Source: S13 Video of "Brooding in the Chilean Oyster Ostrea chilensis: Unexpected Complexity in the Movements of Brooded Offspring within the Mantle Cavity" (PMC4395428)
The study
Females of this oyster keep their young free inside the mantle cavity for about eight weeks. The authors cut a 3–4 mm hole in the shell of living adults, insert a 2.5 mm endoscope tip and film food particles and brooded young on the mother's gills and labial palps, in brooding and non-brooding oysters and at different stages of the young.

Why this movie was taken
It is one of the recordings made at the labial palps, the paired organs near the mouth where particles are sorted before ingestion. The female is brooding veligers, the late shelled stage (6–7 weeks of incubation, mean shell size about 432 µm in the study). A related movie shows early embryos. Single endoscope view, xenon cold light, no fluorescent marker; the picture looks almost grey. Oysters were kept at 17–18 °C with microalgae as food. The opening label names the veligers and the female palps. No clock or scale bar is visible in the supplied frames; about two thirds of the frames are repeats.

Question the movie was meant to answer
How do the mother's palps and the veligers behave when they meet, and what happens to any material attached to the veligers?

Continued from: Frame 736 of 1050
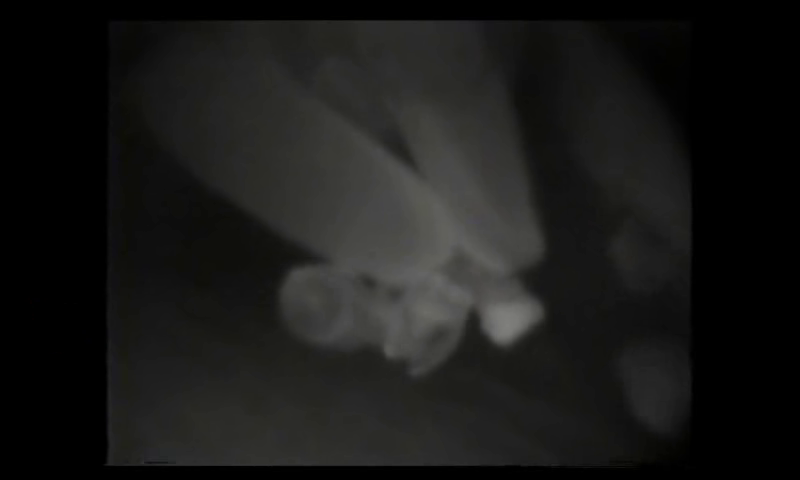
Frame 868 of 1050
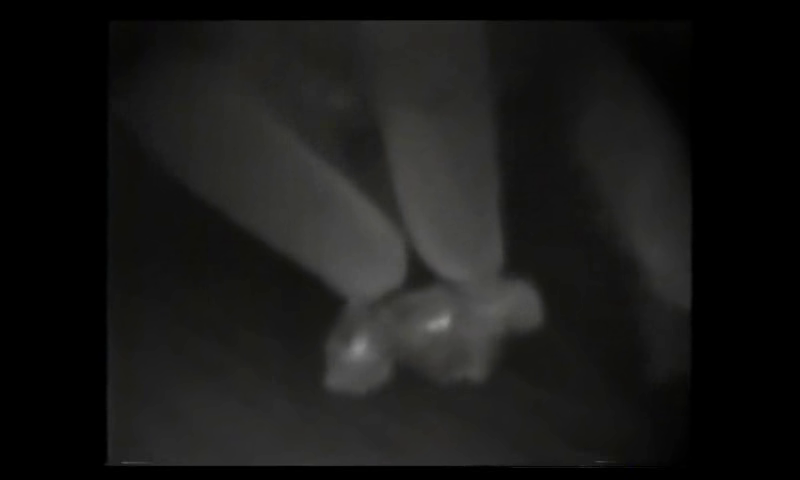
The mother's palps are reopening while the veligers gather into a chain beneath their tips, probably bound by mucus. The near palp slides back off its partner, mostly late in the interval, and both become narrower. Muscular contraction or twisting could do this, although viewing angle may contribute.

The ringed veliger turns and travels along the near palp's outer margin to its tip, which is real transport relative to the tissue. Its ragged projection seems to change sides as it turns, so the material has probably not been shed. The angular neighbour becomes a smooth, shell-like oval, consistent with turning, and a pale band joins it to the bright wedge. That band could be mucus, or the wedge could be this larva's velum rather than a separate individual.

The wedge then dims to a pale lobe, through velum withdrawal or rotation. By the end, the chain touches both tips, bearing shell- or mucus-like glints. This supports collective, mucus-bound handling; cleaning remains unshown.

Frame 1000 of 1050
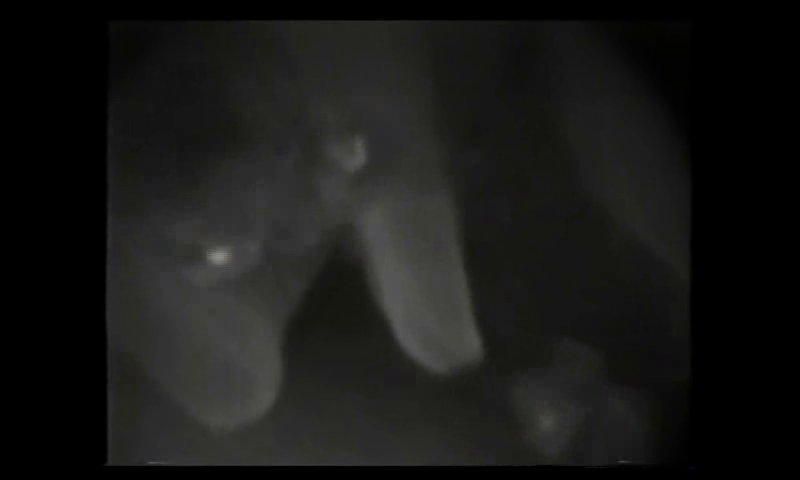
The mother's palps are letting go of the veliger chain, and the chain loses its end member. As one palp swings away and broadens, probably by muscular relaxation or turning, the pale lobe at the chain's far end necks in, parts from the chain within about ten frames and later drifts off and leaves sight. Once free it has a bright front and a dim taper trailing toward the chain, with a faint streak between them for a while. A stretching mucus link would look like this. The piece is large, close to a velum's width, and resembles the earlier wedge-shaped larva, so it is more likely a veliger released singly than debris cleaned from one.

The rest of the chain stays on the other palp's tip, compacts into a wedge, slips around that tip and ends clear of it. It travels further than the palp, so the separation exceeds the view shift. Mucus probably still binds these young, while mantle-cavity flow or velar beating could carry them; dimming suggests they also move deeper. Faint oblique lines on the broadened flap could be sorting ridges.

Meanwhile, another probable veliger becomes distinct in the cleft. It shifts slightly tipward, then moves mainly with its palp. A glinting body appears late over the opposite flap. Fresh brood may therefore be arriving as the first group leaves.

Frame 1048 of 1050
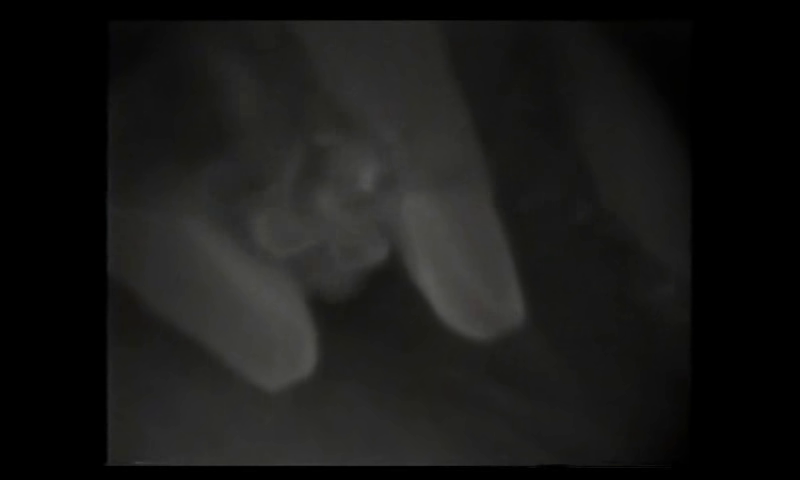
The mother's palps are gathering a second group of veligers as the first chain drifts off, dims and disappears by the middle of the interval, probably into deeper water. This supports my suggestion that fresh brood was arriving. The glinting body on one flap loses its glint abruptly, looks elongated, then reappears as a rounded, ringed veliger in the cleft, as a turning shelled larva would.

The veliger beside the opposite palp travels tipward while that palp drifts the other way, gaining roughly three-quarters of a veliger's width on it, so this is real transport. By the end, several bodies form a compact cluster across the cleft, probably joined by mucus, with its leading edge nearer the tips. The two flaps drift together without clearly closing, so squeezing is not evident; palp cilia or the veligers' vela could drive this.

Across the movie, palps repeatedly gather, hold and release veligers, often in clumps, while single larvae turn at the tips or shoot away from the mass; none is seen swallowed. Large pale pieces twice part from other bodies, but either could be a larva. Smaller attached material is never clearly followed off a veliger, so cleaning remains plausible but undemonstrated here.

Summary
The mother's labial palps are muscular flaps that normally sort food, and here they handle late veligers lying free in the mantle cavity. Palp bending opens and closes the cleft; mucus, palp cilia, cavity flow and the veligers' own vela may move the young, but none of these drivers is resolved. Only frame numbers are available as times.

- Frames 1–232: The palps hold several veligers; one rolls back to show its plicate face, then the other slides over the brood. A pale lobe parts from a veliger and crosses to the plicate side (77–109).
- Frames 233–511: A crowded mass creeps tipward, while single ringed veligers shoot back toward the flap bases (271–321). A strand between young snaps at one end and is drawn in (471–511).
- Frame 513: An abrupt jump, probably an edit, breaks continuity.
- Frames 514–736: A veliger, labelled with an extended velum, turns several times at the palp tips and ends outside them as they close.
- Frames 737–868: The palps reopen as a chain of veligers gathers beneath their tips.
- Frames 869–1048: The palps part, the chain loses its end member (903–911) and leaves, and a second cluster collects in the cleft.

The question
The movie answers partly. It clearly shows palps and veligers in repeated contact: the palps hold, cover and release the young. Clumps creep tipward (279–418, 1000–1048); single larvae can move quickly the other way (271–321) or turn in place (514–736). At least one veliger has its velum extended, by the authors' label. No veliger is seen swallowed.

The fate of attached material is not settled. Two pale bodies do part from others (83–97, 903–911), but both are nearly veliger-sized and could be larvae; the second looks like one. A spiky tag vanishes as a veliger sweeps across it (309–313), another fades by 463, and a ragged projection seems to persist at 736–868. In the authors' companion embryo movie a label marks "Releasing clean embryos"; nothing here is labelled as material leaving a veliger. Cleaning is plausible, but these frames do not demonstrate it.

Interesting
1. *The clump creeps one way while single veligers shoot the other (271–321).* Mucus may hold the mass on a slow palp tract, while larvae that come loose enter a faster current or swim. The opposite directions are clear; the cause is a guess. Test by adding shell-sized beads with and without mucus, and by comparing live with anaesthetised veligers.

2. *One veliger turns over at the palp tips with its velum out (514–736).* The larva may influence its own handling, or the closing palps may roll it. I am fairly sure of the turning, because the bright disc becomes a wedge while a dim part stays at the tips, but unsure of its cause. Test with live, anaesthetised and dead veligers, and faster, sharper imaging of cilia.

3. *A taut strand between young breaks and its free end is drawn back to one group (471–511).* A faint line persists between the piece and the cluster, so an elastic mucus thread is likely and could recapture debris or stray young. My confidence is moderate, because no stain shows mucus. Test with mucin stains or fluorescent lectins, and with mucus-degrading treatment.

